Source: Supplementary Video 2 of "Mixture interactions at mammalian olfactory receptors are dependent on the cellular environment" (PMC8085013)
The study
The authors use an AAV vector, given into the nose, to express Olfr73 together with the calcium sensor GCaMP3 in olfactory sensory neurons of rats and mice, and compare odorant responses there with those of the same receptor in cultured HEK293 cells.

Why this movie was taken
It is the mouse recording behind a figure panel that tests the vector in tissue. Freshly dissected olfactory epithelium from an adult mouse is viewed with its apical surface up, by widefield fluorescence (40x water-immersion objective). One grey-scale panel shows GCaMP3 (brighter when calcium rises). The field contains the dendritic knob of one neuron, with cilia attached, and several much larger non-sensory sustentacular cells. The figure made from this recording used 5-s pulses of eugenol (5 µM) and methylisoeugenol (1 mM); pulse times are not marked in the frames seen. Acquired at 2 frames per second; 350 frames in the file. No scale bar or clock.

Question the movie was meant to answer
Does GCaMP3 fluorescence change in the knob, its cilia or the surrounding cells during the recording, and if so when and where?

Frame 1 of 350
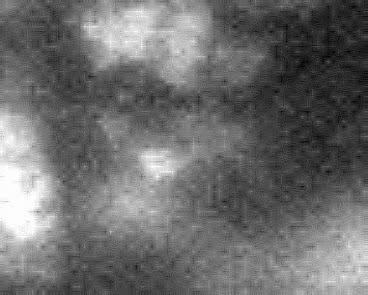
We are looking down on the apical surface of olfactory epithelium, where each sensory neuron ends its dendrite in a small knob that carries the cilia, set among the broad tops of sustentacular cells. The small, compact bright spot near the centre is probably the neuron's knob. The much larger glowing patches around it fit sustentacular cells, which the vector evidently also reached. Faint haze and a weak streak beside the knob may include cilia, but none can be traced with confidence.

In other work, odorant binding to a ciliary receptor activates Golf and adenylyl cyclase III. The resulting cAMP opens cyclic nucleotide-gated channels, and calcium enters the cilia and rises in the knob. Olfr73 is a known eugenol receptor, so pulses of eugenol and methylisoeugenol ask whether the vector-driven receptor couples to this pathway in a real neuron. Sustentacular cells lack that ciliary transduction machinery, so they offer a useful comparison, although they can raise calcium through other signals such as ATP.

For now the frame gives only a starting level, presumably rest. GCaMP3 brightness reflects expression, cell thickness and focus as well as calcium, so the brighter sustentacular cells need not hold more calcium; only changes within each cell will be informative.

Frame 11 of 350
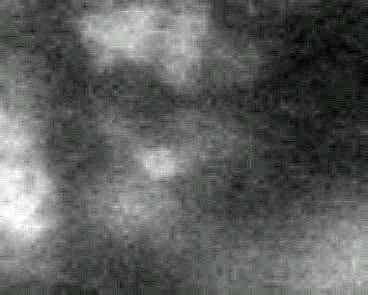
The neuron appears to remain at rest over these first five seconds, but one of its neighbours is already active. The knob keeps its place and compact form and never brightens, and no cilium lights up beside it, so there is no sign yet of transduction channels letting calcium in.

A faint, cell-sized patch at one end of the brightest sustentacular cell brightens over the first 2.5 to 3 s and has begun to fade by the end. Nothing around it rises at the same time, so this is probably a calcium rise in one non-sensory cell. In other work, sustentacular cells release calcium from internal stores through phospholipase C, for example when ATP reaches them (PMC3176191); no trigger can be seen here.

Everything else dims slightly and together: the knob, the other sustentacular cells and the haze between them. Cells of such different types are unlikely to lower their calcium in step, so early bleaching of GCaMP3 and tissue autofluorescence is the likelier cause. An odorant response should stand out against this decline, and a slow loss of brightness later should not be read as calcium extrusion by itself.

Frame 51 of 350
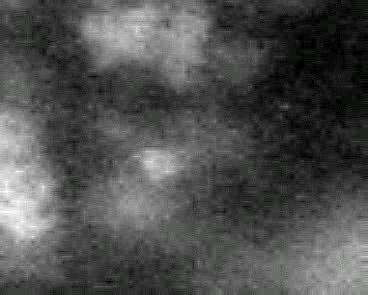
The neuron is still at its resting level about 25 seconds into the recording. Its knob stays compact and in place, with only frame-to-frame flicker, and no cilium emerges from the haze beside it. Either odorant has not yet reached the cilia or this cell has not responded; without pulse times the movie cannot separate the two. The knob's steadiness argues against calcium overload in a dying neuron and gives a usable baseline for a later response.

The faint cell at one end of the brightest sustentacular cell behaves differently. Its first rise is over by about 9 s, it stays low for some ten seconds, then it brightens again to a peak near 23 s and has largely faded by the end. Bleaching cannot restore brightness, and a focus or lamp change would alter the adjoining cells, so a second local calcium rise is the likelier reading. It does not spread to other sustentacular cells, unlike a tissue-wide ATP signal from damage, and the knob does not follow it.

The slow dimming continues in the other cells and the haze between them, which still fits bleaching better than a coordinated fall in calcium.

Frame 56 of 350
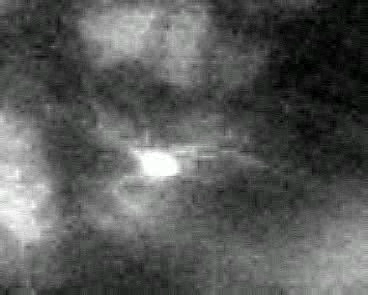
The sensory neuron has begun to respond, with calcium apparently rising in its cilia before its knob. About one second into this interval a cilium starts to emerge on one side of the knob, and it is clearer half a second later while the knob is still near rest. The knob then brightens sharply over the last second, until it saturates the display and hides any further rise. More faint processes appear on its other side, revealing several cilia spread over the epithelium.

This order fits odorant activating receptors on the cilia, with calcium entering through cAMP-gated channels there and then reaching the knob. Diffusion from many cilia probably contributes, and voltage-gated channels could add to the late, steep rise.

No sustentacular cell flares with the neuron. All of them, and the dark ground between, lift by a similar small amount as the knob brightens, which fits stray light from the neuron better than a tissue-wide ATP signal. The faint, active cell beside the brightest one is near a low point as the response starts. In other work both eugenol and methylisoeugenol activate Olfr73 (PMC4598832), so either could be acting here; the movie cannot say which.

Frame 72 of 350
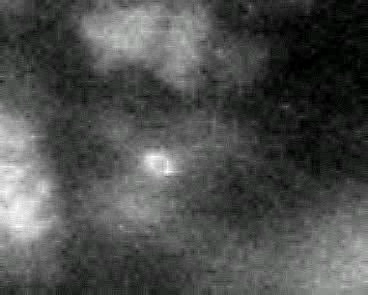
The neuron passes its calcium peak and recovers within these eight seconds. GCaMP3 signal spreads furthest about 1.5 s in, when the saturated knob looks widest and cilia stand out on both sides, with a curved one probably looping below. The cilia then dim from about 2.5 s and are almost lost by 5.5 s. The centre of the knob stays saturated until about 6 s and then falls steeply, ending as a small, dimmer spot.

The cilia seem to recover first, as expected if cAMP-gated channels close and thin processes clear calcium quickly. The true lead is probably small, because the knob's less saturated margin already loses half its extra signal at about 33 s, within a second of the cilia. In other work, odorant washout, cAMP breakdown, calcium-calmodulin feedback on the channels and Na⁺/Ca²⁺ exchange, the main calcium exit from mouse knobs (PMC2621343), end the response; this movie cannot separate them.

The bright sustentacular cells only lose the slight lift they shared with the neuron, so neither bleaching nor focus drift explains the fall. The faint neighbour flashes again, peaking about 3.5 s in. It had flashed before the neuron ever responded, so odorant need not be the cause. The neuron's recovery also argues against damage.

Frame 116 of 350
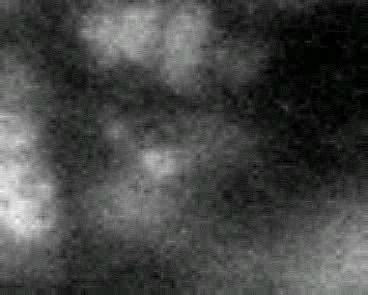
The neuron finishes its recovery and settles into a quiet interval. Its knob loses most of the remaining excess signal in the first several seconds, then stays a small, modestly bright spot with little change for the rest of these 22 seconds, and no cilium reappears. GCaMP3 is therefore reporting low, fairly steady calcium. The slower tail after the steep fall probably combines the last calcium being removed by exchangers and pumps with calcium leaving the sensor.

No second neuronal response occurs, so either no effective odorant arrived or the neuron was still adapted. In other work, calcium feedback on the transduction pathway can reduce sensitivity for a time; only a later response could show that this cell remains excitable.

The faint cell beside the brightest sustentacular cell flashes twice, peaking near 42 s and near 57 s, with a low stretch between. The knob is quiet each time and the adjoining cells do not join in, so the cell's calcium rises look self-paced or locally triggered, probably by release from internal stores, and not tied to the odorant response. The bright sustentacular cells keep dimming slightly, as expected from bleaching, so the knob's slight late decline need not mean falling calcium.

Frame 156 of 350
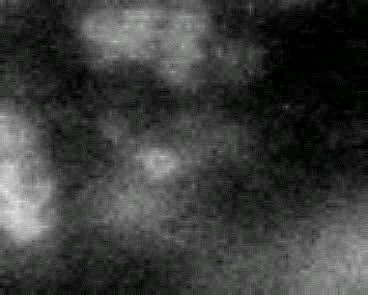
The neuron stays quiet for these 20 seconds. Its knob remains a small, modestly bright spot that dims only slightly, and no cilium reappears, so calcium probably stays near rest. About 50 seconds after its response began, the cell has either met no further effective odorant or is still adapted.

The faint non-sensory cell at one end of the brightest sustentacular cell stays active. It finishes the previous rise within a few seconds, stays low, flashes again about 13.5 seconds in, and is dark by the end. Bleaching cannot restore brightness, and focus drift should also alter the adjoining cells, which hold nearly steady. The flash fills the same cell-sized area as before and fades within several seconds, as expected if internal stores release calcium and then take it back; in other work, sustentacular cells do this through phospholipase C and IP3 when ATP acts on them (PMC3176191). The knob does not follow, so nothing links the flash to odorant transduction.

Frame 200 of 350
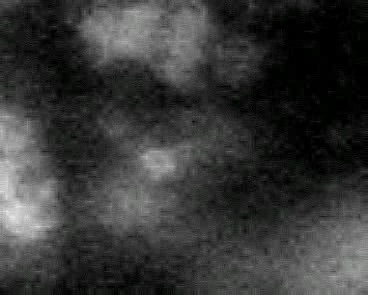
The neuron stays at rest for another 22 seconds. Its knob remains a small, modestly bright spot with no lasting rise, and no cilium reappears, so there is still no test of whether it can respond again, more than 70 seconds after its first response began.

Non-sensory activity now involves more than one cell. The faint cell at one end of the brightest sustentacular cell flashes about 2.5 s in and is low again by about 8 s, then stays quiet for the rest of the interval, its longest pause so far. One bright sustentacular cell nearby brightens slightly about 5 s in. A dim cell at the opposite end of the brightest one shows a weak rise at 7.5 s and a clear one near 20.5 s, when the first cell is dark. These rises keep to separate cells and times, so a lamp or focus change is unlikely and each cell probably releases calcium from its own stores. The first three follow one another within five seconds and could reflect a shared trigger such as ATP, but the later one came alone. None of them triggers the neuron.

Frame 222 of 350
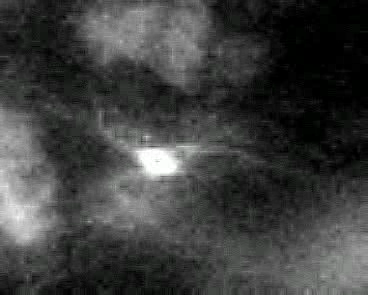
The neuron responds a second time, about 83 seconds after its first response began, so it has stayed excitable and any adaptation has lifted enough for a strong calcium rise. Its knob rests for the first nine seconds. At about 10 s a cilium emerges on one side while the knob has only begun to brighten; half a second later the knob rises steeply, and it is largely saturated by the end as cilia stand out on both sides, fairly straight ones on one side, a bent one on the other. The cilia therefore probably lead again, though only by about one frame. Saturation prevents comparing peak size with the first response.

The repeat of a fast rise after a long quiet baseline fits a second odorant pulse reopening cAMP-gated channels. Which odorant acted remains unknown; spontaneous activity or, as in other work, mechanical sensitivity to flow is not excluded.

The bright sustentacular cells show only a slight lift shared with the whole field, probably stray light from the neuron. The faint active cell flashes strongly about 7 s in and is falling before the neuron starts. Several similar flashes came without any neuronal response, so it is an unlikely trigger.

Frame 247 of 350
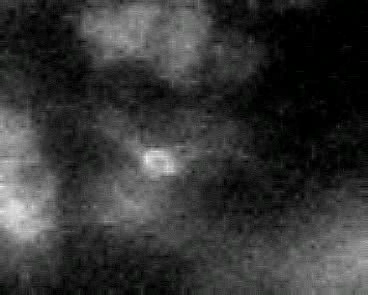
The neuron goes through its second calcium peak and most of its recovery. The cilia are clearest over the first two seconds and their far ends then sink into the haze, but processes on both sides can still be traced until about 10 s, and one faintly to the end. The knob stays saturated until about 9 s, then falls steeply and ends as a smaller, dimmer spot, still fading.

This time the cilia do not clearly recover before the knob: both lose half of their extra signal at about 120 s. The response also lasts longer. At the knob's less saturated margin it stays above half height for about 10 s, against about 5.5 s the first time, despite bleaching. That argues against lasting desensitization or run-down of transduction. Longer-lasting signal in the cilia suggests that transduction channels there stayed open longer, as a stronger, different or more slowly cleared odorant would cause; slower calcium extrusion could also contribute.

Two dim non-sensory cells at opposite ends of the brightest sustentacular cell flash during this interval, one near 8 s, the other near 3.5 s and again near 10.5 s. Their timing follows neither the neuron nor each other, and the bright sustentacular cells lose only the slight lift they shared with the neuron.

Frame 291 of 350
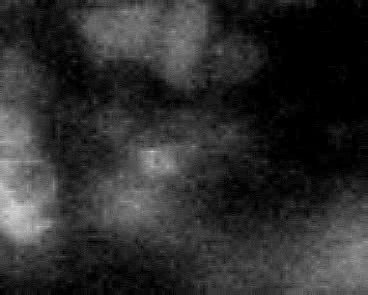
The neuron completes its second recovery and returns to quiet. Its knob loses the remaining excess signal over roughly the first 7 s, then stays a small, modestly bright spot with only slight dimming, and no cilium reappears. The same fast fall followed by a slower tail occurred after the first response, so the cell has twice cleared its calcium load, which argues against damage or failing extrusion. The residual dimming is probably bleaching.

The non-sensory cells become more active. The faint cell at one end of the brightest sustentacular cell flashes about 7 s and 16.5 s in and is rising a third time at the end. The dim cell at the opposite end flashes within a second of each of the first two. A bright sustentacular cell nearby then does something new: its signal drops by about a fifth, reaching a low at 9.5 s, jumps back within three seconds and drifts down again, while the cell beside it holds steady. That pattern fits calcium swinging in one cell, probably through store release and reuptake, and not a focus change. The near coincidence of the two dim cells could reflect coupling or a shared signal such as ATP, or chance. All this happens with the neuron at rest, so it seems independent of odorant transduction.

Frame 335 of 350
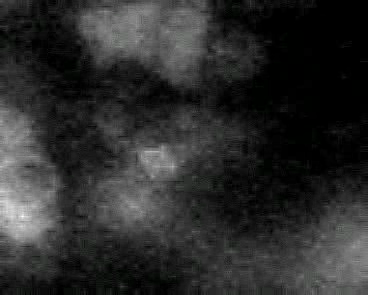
The neuron stays at rest for these 22 seconds. Its knob remains a small, modestly bright spot and no cilium reappears, so calcium probably stays low and no third response has begun, more than 55 seconds after the second.

The non-sensory cells continue without it. The faint cell at one end of the brightest sustentacular cell flashes three times, at the start, about 5 s in and about 12.5 s in, then falls quiet. Its recent flashes are only about 4.5 to 9.5 s apart, closer than before, but the spacing keeps changing, so this is repeated release without a fixed rhythm. The dim cell at the opposite end flashes near 2 s and 14 s, each about 1.5 s after the faint cell, although the middle flash has no partner. The bright sustentacular cell that swung earlier rises modestly near 13 s and again at the end.

In other work, sustentacular cells raise calcium through IP3-dependent store release (PMC3176191), which would fit. The loose pairing between cells could reflect coupling or a diffusing signal such as ATP, and stress from long illumination could raise the pace. Moving fluorescent material is unlikely, because each signal keeps returning to the same cell. The knob shows no matching rise.

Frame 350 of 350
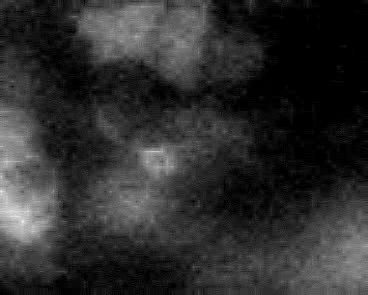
The neuron stays at rest for the last 7.5 seconds: its knob flickers without a lasting rise and no cilium emerges, so there is no third response by the end, about 65 seconds after the second began. This quiet does not show a loss of excitability, because more than 80 seconds separated the two responses.

The non-sensory cells are still changing. The bright sustentacular cell that swung earlier is raised at the start, dips and rises again, and the dim cell at one end of the brightest cell begins to brighten in the last seconds. The most active faint cell shows only a slight rise, little more than a small lift shared by the field.

Across the recording, calcium rose strongly twice in the neuron's cilia and knob, with the cilia leading clearly the first time and by about one frame the second. The second response lasted nearly twice as long. Several non-sensory cells raised calcium repeatedly, at times of their own, before, between and after these responses. The neuron's behaviour fits intact ciliary transduction, probably driven by odorant acting on Olfr73, but without pulse times or a neuron lacking the vector-borne receptor, the movie cannot assign the responses to that receptor.

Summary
Olfactory sensory neurons detect odorants on cilia that spread from a knob at the dendrite's tip. In other work, receptor activation raises cAMP, which opens ciliary channels that admit calcium; Na⁺/Ca²⁺ exchange is the main way mouse knobs then remove it (PMC2621343). Here GCaMP3 shows one mouse neuron resting until about 26 s. Its cilia then brighten, followed by its knob, which saturates the display by about 27.5 s. Signal peaks near 29 s, and cilia and knob margin lose half of it by about 33 s; the saturated knob centre falls from about 34 s, then recovers more slowly. Cilia and knob respond again from about 109.5 s. This response lasts longer, falling to half at about 120 s and nearing baseline around 127 to 130 s; the neuron then rests until the end at 175 s. Non-sensory cells are active too. One faint cell flashes about 14 times from the first seconds on, a dim cell flashes repeatedly from about 98 s, and one bright sustentacular cell swings late. The other bright cells mainly dim slowly, probably by bleaching.

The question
Yes: GCaMP3 fluorescence rises twice in the knob and its cilia, from about 26 s and from about 109.5 s. Frame 56 shows the first response against rest in frames 1 and 51; frame 72 shows its recovery. Frame 222 shows the second, and frame 247 its late recovery. Surrounding cells change as well, but on their own schedule: the faint cell peaks near 3, 23, 31, 42, 57, 71.5, 80, 106.5, 118.5, 130, 139.5, 145.5, 150 and 157.5 s, mostly with the neuron at rest. During both neuronal responses the whole field lifts slightly, which is probably stray light. Unmarked pulses, and no neuron lacking the vector-borne receptor for comparison, mean the movie cannot show which odorant acted or that Olfr73 was responsible.

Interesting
First, at least three non-sensory cells raise calcium repeatedly and locally, and similar flashes occur around the neuron in the study's rat recording. Confidence that the signals are real is high; the mechanism is open. Store release through phospholipase C and IP3, known from ATP responses (PMC3176191), would fit. In the last 45 s two dim cells often flash within about 1.5 s of each other, which may be coupling, a shared ATP signal or chance. Purinergic blockers, store depletion and lower illumination would test this.

Second, cilia lead the knob by about a second in the first rise and by about one frame in the second, which suggests ciliary entry with later knob loading. Confidence is good for the first, moderate for the second. The recovery shows little order: the cilia and the knob's less saturated margin fall within a second of each other, so display saturation exaggerates the knob's delay. Faster, unsaturated imaging with channel or exchanger blockers would test it.

Third, the second response stays above half height for about 10 s, against about 5.5 s, and its cilia stay lit longer too. Confidence in the difference is high, in its cause low. The two odorants differed greatly in dose, 5 µM and 1 mM; in other work methylisoeugenol half-activates Olfr73 near 130 µM (PMC4598832), so odorant identity or slow clearance could explain it, but the order of pulses is unknown. Repeating each odorant in both orders with a flow tracer, alongside vehicle pulses, would separate these from mechanical effects.

